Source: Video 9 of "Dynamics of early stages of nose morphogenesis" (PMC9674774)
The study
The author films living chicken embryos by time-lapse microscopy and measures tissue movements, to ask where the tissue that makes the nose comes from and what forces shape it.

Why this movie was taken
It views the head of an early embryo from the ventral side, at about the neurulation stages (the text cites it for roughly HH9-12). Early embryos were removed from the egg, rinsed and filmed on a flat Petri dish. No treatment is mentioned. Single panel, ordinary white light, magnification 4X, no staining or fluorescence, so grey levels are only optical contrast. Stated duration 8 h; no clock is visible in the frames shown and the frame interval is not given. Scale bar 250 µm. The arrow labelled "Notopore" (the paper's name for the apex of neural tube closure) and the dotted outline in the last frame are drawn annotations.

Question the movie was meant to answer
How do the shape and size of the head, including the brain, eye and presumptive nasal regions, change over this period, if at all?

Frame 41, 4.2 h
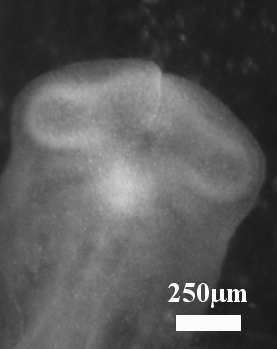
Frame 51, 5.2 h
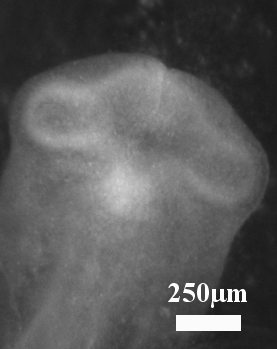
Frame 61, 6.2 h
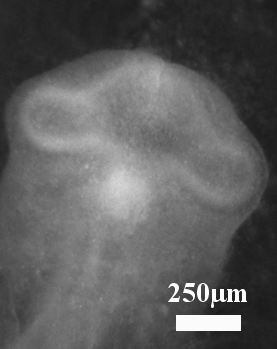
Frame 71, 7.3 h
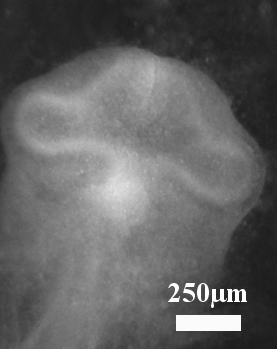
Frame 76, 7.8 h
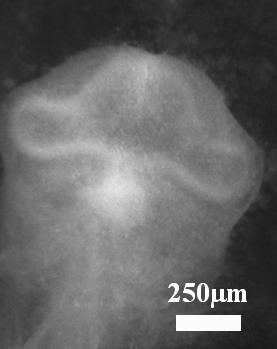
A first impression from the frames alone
The seam separates from the surface notch and comes to lie beneath a continuous outline. Frames: at 4.2 to 5.2 h the bright free edge runs straight into the corner of the contour. From about 5.7 h its rostral end stops short of the contour. By 6.9 to 7.8 h the bright streak starts inside the outline and lies to the projecting fold's side of the remaining notch, by very roughly a few tens of µm. The notes tracked only the caudal end of this line, which comes and goes with focus. Established: in closure, surface ectoderm and neuroepithelium remodel into two separate layers. Inference: the fold edge is being internalised under continuous ectoderm, with the notch left as the surface trace and the streak as the neural seam. This would be better evidence for sealing than fading of the line, but a tilt that separates two depths in projection could look the same.

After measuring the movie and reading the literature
Head seam fades near the rim during closure
In one living chick embryo head, the bright line where two brain folds overlap fades near the head's edge over about an hour, which fits the folds sealing and levelling but could also be a change of viewing angle, and a small dent stays.

No test available here can show whether skin covers the seam; that needs sections, a confocal stack, or deliberate tilting and refocusing. What follows is one embryo in plain light.

The movie shows a chick forebrain from below, one neural fold edge overlapping the other. At first the bright free edge runs to a step in the outline. The first reader saw it later start inside the outline, beside what was left of the step, and proposed sealing under continuous ectoderm.

Fading near the rim is real. The outer 30 µm of the seam stands about 6-19 SD above control lines at frames 28-48 and is at control level from about frame 60, while the stretch 77-115 µm in stays visible. Whole-field defocus would also weaken the deeper seam and soften the rim, and neither happens.

The finding must be narrowed. Allowing the path to bend, the link to the notch is gone in 9 of 9 sampled frames from 60 to 74, but a faint line to the rim beside the notch still slightly exceeds controls in 8 of 9. Before frame 50 the edge already favoured that side in 7 of 7 frames, so the offset is largely old. A dent of 7-19 µm persists. The seam does not visibly withdraw: its tissue keeps its depth under the rim at 3 of 3 retested positions, with return errors up to 38 µm. Off the midline, 12 of 12 control tracks gained depth, so the silhouette does shift over tissue as the head balloons.

Elsewhere, 0 of 5 other movies captures the transition. Two show the late state: MOESM11, with the streak already inside the rim at its first frame and the notch shrinking, and MOESM14, with a bright midline 40-45 µm inside under a dent. A younger frontal view, MOESM23, ends with the seam still at the notch. The order fits progressive closure, across different embryos and views.

Levelling and fusion of the folds is my best reading, at about one half. A change of viewing geometry is close behind. Continuous ectoderm, separation of layers and the cause are inferred.

The source paper links notopore closure to brain dilation and prints four frames of this movie, without describing this detail in the passages read. A recent chick study states that on fusion the non-neural ectoderm separates into a continuous layer over the closed tube. Only the timing of rim fading in one embryo is left as new, so interest is low.

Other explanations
(a) Geometry: head rounding or pitch makes the projected rim a different piece of surface, so the step is seen at another angle. About 0.4. For: the rim rises about 77 µm over f46-76 while the bright spot hardly moves in the image, and tissue off the midline gains depth below the rim in 12 of 12 control tracks, so the silhouette does move relative to tissue. Against: the seam strip itself keeps its depth at 3 of 3 positions retested, though return errors reach 38 µm. (b) Whole-field defocus, under 0.05: blurring f48 enough to dim the rim end to the f60-64 level (sigma 3-4 px) drops the deep ridge to 0.49-0.39 and rim gradient to 7.3-6.3, against real values 1.5-1.9 and 13-14. Local, depth-dependent blur is not excluded. (c) Debris or haze, under 0.05 for the f50-60 change: background rises only 35.3 to 37.1 by f61; debris does spoil the late notch. (d) Adhesion or flattening of one fold without epithelial fusion looks the same here and is not separable from the best reading.

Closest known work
PMC13680966 (opened): chick; cranial folds zipper forward until the anterior neuropore closes, and upon fusion the non-neural ectoderm separates from the neural ectoderm to form a continuous layer over the closed tube. Same species and process; differs in view and method (fluorescence live imaging, no rostral rim in profile found in the passages read). Left as new: only the timing of optical fading at the rim in one unstained embryo. PMC6069860 (opened): mouse hindbrain; one mixed sheet becomes closed tube plus surface sheet, with live imaging after closure. PMC7618324 (opened): chick brain expansion as the neuropores close; concerns pressure, cites Schoenwolf 1979 (not opened). PMC4535158 (abstract only): mouse separation of surface ectoderm and neural tube.

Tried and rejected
Fixed-threshold tip position: jumps about 10 px between frames and fails after f73. Notch by global hull: caught debris, replaced by local concavity; rim in frames 5-8 still spoiled. A total gap: rejected after the bending-path test. Retreat of the seam from the rim: not supported by tracking. First MOESM11 contour map was saturated, redone. Lateral wall gaps in later MOESM14 frames are contaminated, not used. Literature searches gave mainly mouse or spinal work.

